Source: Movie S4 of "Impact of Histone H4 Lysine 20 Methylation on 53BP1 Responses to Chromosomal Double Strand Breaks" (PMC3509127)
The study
The authors use a focused multi-photon laser (780 nm) to damage DNA in a tiny volume of the nucleus of living mouse embryonic fibroblasts, film fluorescently tagged DNA damage response proteins, and test how histone H4 lysine 20 (H4K20) methylation and the enzymes that make it bear on the response of 53BP1.

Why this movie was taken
It is the example cell for Suv4-20h1/h2 double-null fibroblasts, which lack the two enzymes that convert H4K20me1 to H4K20me2/me3. The single greyscale channel is mCherry-F53BP1, a tagged fragment of 53BP1 (widefield epifluorescence). One nucleus is shown. A white box is drawn on it; the paper does not explain it, but it probably marks the laser-targeted region. The printed clock runs from -01:00 to 30:00 min:sec, about 30 s per frame; two images precede the 5 s laser exposure. Scale bar 10 µm.

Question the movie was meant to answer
In a cell lacking Suv4-20h1/h2, does the mCherry-F53BP1 signal at the laser-targeted site change after damage, and if so, when and how much?

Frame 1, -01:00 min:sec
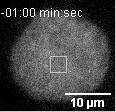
This fibroblast nucleus is in its resting, pre-damage state, with mCherry-F53BP1 spread through the nucleoplasm and little sign of accumulation anywhere. From other work, 53BP1 is a chromatin-binding repair factor that gathers around double-strand breaks and favours end joining. Its tandem Tudor domain binds H4K20me2, and to a lesser extent H4K20me1. Break signalling through ATM, γH2AX, MDC1 and the ubiquitin ligases RNF8 and RNF168 makes the flanking chromatin able to retain it. The tagged fragment presumably keeps the chromatin-binding part, so it reports recruitment rather than the full repair function.

This cell lacks Suv4-20h1/h2, so its H4K20 should remain largely monomethylated. The laser will ask whether chromatin poor in H4K20me2/me3 can still capture the fragment, and whether capture is delayed or weak.

One minute before exposure, the signal fills a nucleus roughly 20 µm across and falls off sharply at its edge, as expected for a nuclear protein that is mostly unbound or bound diffusely. The boxed region, probably the target, matches its surroundings. Faint mottling may reflect uneven chromatin or nucleoli, but camera noise limits that reading. No distinct bright focus suggests a large pre-existing 53BP1 body, so this is a clean baseline.

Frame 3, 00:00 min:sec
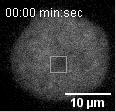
The laser has now hit the nucleus, and its first visible effect on mCherry-F53BP1 is a loss of signal at the target. The nucleus held its baseline through -00:30. At 00:00 the boxed region is clearly darker than its surroundings, which supports the guess that the box marks the damaged site.

This is most likely photobleaching: the intense pulse destroys mCherry fluorescence, so the dip need not mean that 53BP1 has left the chromatin. True displacement of the fragment from the damaged chromatin could contribute, but one channel cannot separate the two.

The rest of the nucleus has also dimmed modestly, as expected if mobile bleached molecules have already mixed through the nucleoplasm, though imaging conditions could add to this. The remaining dip suggests that exchange at the site is incomplete, perhaps because some fragment binds chromatin transiently.

No accumulation is visible yet. Any later rise must first refill this bleached spot, so only signal above the surrounding nucleoplasm would show capture.

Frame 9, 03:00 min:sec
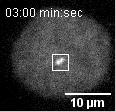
The damaged chromatin is now capturing mCherry-F53BP1, so loss of Suv4-20h1/h2 does not block recruitment in this cell. The bleached dip largely refills by 00:30 and is indistinguishable from its surroundings by 01:00. This favours bleaching followed by exchange of mobile fragment, and argues against lasting displacement from the chromatin.

Capture begins about 90 s after damage, when a faint spot rises above the nucleoplasm. It is clear by 02:00 and strengthens through 03:00 into an elongated, uneven focus about 2 µm long. Only fragment held at the site can exceed its surroundings. The rest of the nucleus does not visibly dim as the focus grows, so the bound share is probably small.

The lag probably reflects the time ATM, γH2AX, MDC1 and RNF8/RNF168 need to prepare the chromatin. The Tudor domain may be using the abundant H4K20me1, or residual H4K20me2 made by another enzyme; this movie cannot distinguish them. Whether 90 s is a delay needs a wild-type comparison.

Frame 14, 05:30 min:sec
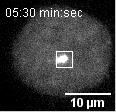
The damaged chromatin keeps accumulating mCherry-F53BP1, so capture without Suv4-20h1/h2 is robust as well as possible. The thin, uneven streak thickens steadily from about 1 to nearly 2 µm across and becomes a compact focus about 2.5 by 2 µm, more than doubling its visible area. The areal gain is somewhat slower after 04:00 than before, but the centre has been at display maximum since about 03:30, so a slowing of binding cannot be inferred.

The widening probably reflects γH2AX and RNF8/RNF168-dependent ubiquitin marks spreading along flanking chromatin and creating more binding sites. Denser binding within the original zone, whose dim edges become visible as it brightens, would look similar in widefield. The fragment cannot show whether either involves new H4K20 methylation.

The surrounding nucleoplasm shows no clear depletion, so the mobile pool still seems ample and binding sites, rather than supply, probably limit the signal. The box is repositioned roughly with the focus, so it appears to track the damaged site; the nucleus shifts with it, so the site is not travelling far within the nucleus.

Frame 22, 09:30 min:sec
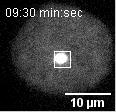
The damaged chromatin is still gaining mCherry-F53BP1 nearly ten minutes after the laser, so this Suv4-20h1/h2-null cell sustains the response and shows no sign of releasing the fragment. The focus grows from about 2.5 by 2 µm to nearly 3 by 2.5 µm, mostly across its short axis. It rounds up progressively, its long axis falling from about 1.5 times the short one to about 1.1 times by 09:30, and its area expands through the whole interval without a clear slowdown.

Rounding could mean that binding sites are spreading into neighbouring chromatin, or that broken chromatin is clustering. In other work, 53BP1 also forms droplet-like assemblies, but this fragment may not drive that itself. Because the centre is saturated, weakly occupied edges crossing display maximum could also enlarge and round the focus without any spread.

No second focus appears, so capture remains confined to the target. The nucleoplasm is about 5% dimmer, which could reflect imaging bleaching or modest depletion; a substantial free pool remains.

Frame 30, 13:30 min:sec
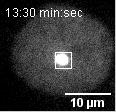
The damaged chromatin now mainly holds mCherry-F53BP1 at a high level, and expansion of the focus comes to a near halt. The focus gains almost a fifth in area until about 12:00, reaching about 3 µm across and nearly round, and then stays the same through 13:30. The response in this Suv4-20h1/h2-null cell is therefore persistent, with no visible release.

A stable size need not mean static binding. In other work, about half of the 53BP1 in compact foci is replaced within a minute (PMC12461648), so the focus probably reflects continued capture balancing loss. Underneath, RNF168-dependent ubiquitination and its removal by deubiquitinases may be nearing balance, limiting how far retention spreads. Alternatively, binding could still be densifying inside the focus, because its saturated centre hides further gain. A faint haze around the focus has become slightly stronger, as blur from a brightening core would produce.

The nucleoplasm is only a few per cent dimmer and no other focus forms, so exhaustion of free fragment is an unlikely reason for the slowdown. Limited binding sites at the target fit better.

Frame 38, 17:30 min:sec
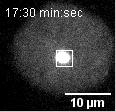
The damaged chromatin retains mCherry-F53BP1 and may still be gaining it very slowly, so 17 minutes after damage this Suv4-20h1/h2-null cell shows no net release. The focus widens from just under 3 µm to slightly over 3 µm while its short axis stays near 2.5 µm. The gain builds gradually from about 15:00 but barely exceeds frame-to-frame variation, and the box outline hides part of the edge. If it is real, 13:30 was a slowing of capture rather than a firm plateau.

Slow filling of weakly occupied flanking chromatin would produce this, as would loosening of the damaged chromatin itself; the saturated centre hides any change in binding density there. The lasting signal suggests that many breaks remain unrepaired or that their chromatin marks outlast repair, which the fragment cannot distinguish.

The nucleoplasm stays labelled with no clear further dimming, so free fragment remains available. The focus and nucleus shift slightly together, which fits cell movement or drift rather than migration of the damaged site within the nucleus.

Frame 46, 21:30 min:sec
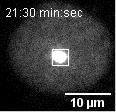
The damaged chromatin keeps gaining mCherry-F53BP1 slowly through 21:30, so this Suv4-20h1/h2-null cell shows no net release and the slow widening suggested earlier continues. The visible area of the focus grows by roughly a tenth, mostly along its long axis, while the nuclear edge stays about as sharp as before, so loss of focus is an unlikely cause. Capture still seems to exceed loss slightly, probably as marks continue to accumulate or weakly occupied chromatin fills in; the saturated centre hides how much.

A faint haze borders the focus just outside the box. It is most obvious along the flanks that lie closest to the box edge, becomes clearer from about 19:00, and is present to some degree on every side. Widefield blur from a thick focus whose saturated core is still brightening explains this most simply. Weak retention by adjacent chromatin, through a limited spread of RNF168-dependent marks, remains possible.

The nucleoplasm dims by only about 4%, so free fragment still appears available.

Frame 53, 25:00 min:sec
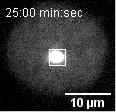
The damaged chromatin still holds its mCherry-F53BP1 at 25 minutes, with no visible net release in this Suv4-20h1/h2-null cell. The focus stays slightly over 3 µm long and about 3 µm across; the small differences are within frame-to-frame variation, although its saturated centre hides modest gain or loss. Capture and loss therefore appear close to balance, probably because enough γH2AX- and RNF168-dependent marks persist to retain new fragment as bound molecules leave.

The faint haze moves with the focus, so it belongs to the damaged site rather than to chance nucleoplasmic mottling. It is slightly stronger and lies on all sides, which fits blur from a core that is still brightening behind the saturated display. If so, some net capture continues although the outline no longer shows it; weak binding in neighbouring chromatin is a less direct explanation.

The nucleus and focus shift together by about 0.7 µm, so this is movement of the nucleus or stage drift, not travel of the damaged chromatin within it. The nucleoplasm remains labelled, so free fragment is still available.

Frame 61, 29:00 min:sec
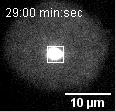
The damaged chromatin keeps its mCherry-F53BP1 to 29:00, so this Suv4-20h1/h2-null cell shows no net release almost half an hour after the laser. The focus stays slightly over 3 µm long and about 3 µm across. Its visible area creeps up by about 5%, but one edge of the nucleus also softens late, so a small focus drift could contribute. Capture and loss are probably near balance, although the saturated centre could conceal modest change either way.

The haze no longer strengthens clearly. It still borders every side, and at 28:30 it is conspicuous at one end of the focus where the signal spills past the box. Its near-symmetry favours widefield blur from a bright, thick focus over directional spread into neighbouring chromatin.

Overall, accumulation in this cell is first visible about 90 s after the laser, becomes strong and lasts. Suv4-20h1/h2 are therefore dispensable for capture and retention here, but any difference in rate or amount needs quantification against wild-type cells.

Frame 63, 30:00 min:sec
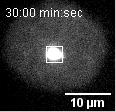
The damaged chromatin still retains mCherry-F53BP1 when the movie ends, 30 minutes after the laser, and nothing visibly changed in the last minute. The focus stays slightly over 3 µm long and about 3 µm across, the nucleoplasm remains labelled, and no second focus appears. Capture and loss are therefore probably near balance, with the marks that hold the fragment outlasting the recording; whether the breaks themselves persist is unknown.

The 90 s before the signal rose above the nucleoplasm is not evidently a delay: in two control movies of wild-type fibroblasts from the same study the fragment also first stands out at 90 s. The bleached dip could mask earlier capture in all of them.

For the question asked, the signal dips at exposure, refills within about a minute, exceeds its surroundings from about 90 s, grows mostly over the first twelve minutes, gains slowly after that and never falls back. Strong capture thus does not require Suv4-20h1/h2 in this cell, probably because H4K20me1 or residual H4K20me2 suffices. The saturated centre prevents measuring how much accumulated.

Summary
In other work, 53BP1 is retained at double-strand breaks when its Tudor domain binds methylated H4K20 and ATM, γH2AX and RNF8/RNF168 signalling has prepared the chromatin. This Suv4-20h1/h2-null nucleus starts with mCherry-F53BP1 diffuse and no bright focus (-01:00). At 00:00 the target darkens, probably from photobleaching, and it refills by about 01:00 as mobile fragment exchanges. From about 01:30 the damaged chromatin captures fragment above the nucleoplasmic level. The focus is clear by 02:00, compact by 05:30 and nearly 3 by 2.5 µm by 09:30. Fast growth ends at about 12:00. The focus then enlarges slowly, by about a third in area up to 30:00, without visible net release, so capture still slightly exceeds loss or nearly balances it.

The nucleoplasm dims by about a fifth between 00:00 and 30:00. A Suv4-20h1/h2-null cell expressing PR-Set7 that forms no focus (Movie S5) dims by about the same share, so imaging bleaching is enough to explain it and depletion of free fragment need not be invoked.

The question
Yes: the signal at the targeted site changes strongly. It dips at 00:00, matches its surroundings by 01:00, exceeds them from about 01:30, is obvious by 02:00–03:00, grows mainly until about 12:00 and persists to 30:00. Comparing -01:00 with 05:30, 13:30 and 30:00 shows this best.

The movie answers whether and when clearly, but how much only partly, because the centre of the focus saturates the display from about 03:30. The bleached dip could also hide earlier capture. Suv4-20h1/h2 are not required for strong recruitment in this cell. In two wild-type control movies (S2 and S9) the signal also first rises at about 90 s, so no gross delay is apparent; single cells cannot show whether rate or amount is subtly altered.

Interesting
First, the focus changes from a thin, uneven streak at 03:00 to a nearly round body by about 09:30. Repair marks may spread, broken chromatin may cluster, or saturation may hide the original shape. The rounding is clear but its cause is uncertain; unsaturated confocal imaging with labelled histone and γH2AX staining would help.

Second, after about 14:00 the focus keeps widening slowly, and a haze strengthens on all its sides until about 25:00, although the fluorophore is bleaching. The hidden core may still be gaining fragment, binding may be spreading weakly, or late focus drift may add blur. I am moderately confident that net capture continues; raw, unsaturated intensities corrected for bleaching would settle it.

Third, the target refills before it accumulates fragment, suggesting that supply is fast and preparing the chromatin sets the lag. I am fairly confident. In the RNF8-depleted cell (Movie S3) the bleached site refills just as quickly, within about 30 s, yet accumulation is late and weak. In HeLa cells hit by ions, 53BP1 likewise waits about 1–2 min before foci begin to grow (PMC3408406). Bleaching the target with a non-damaging laser would measure exchange alone.

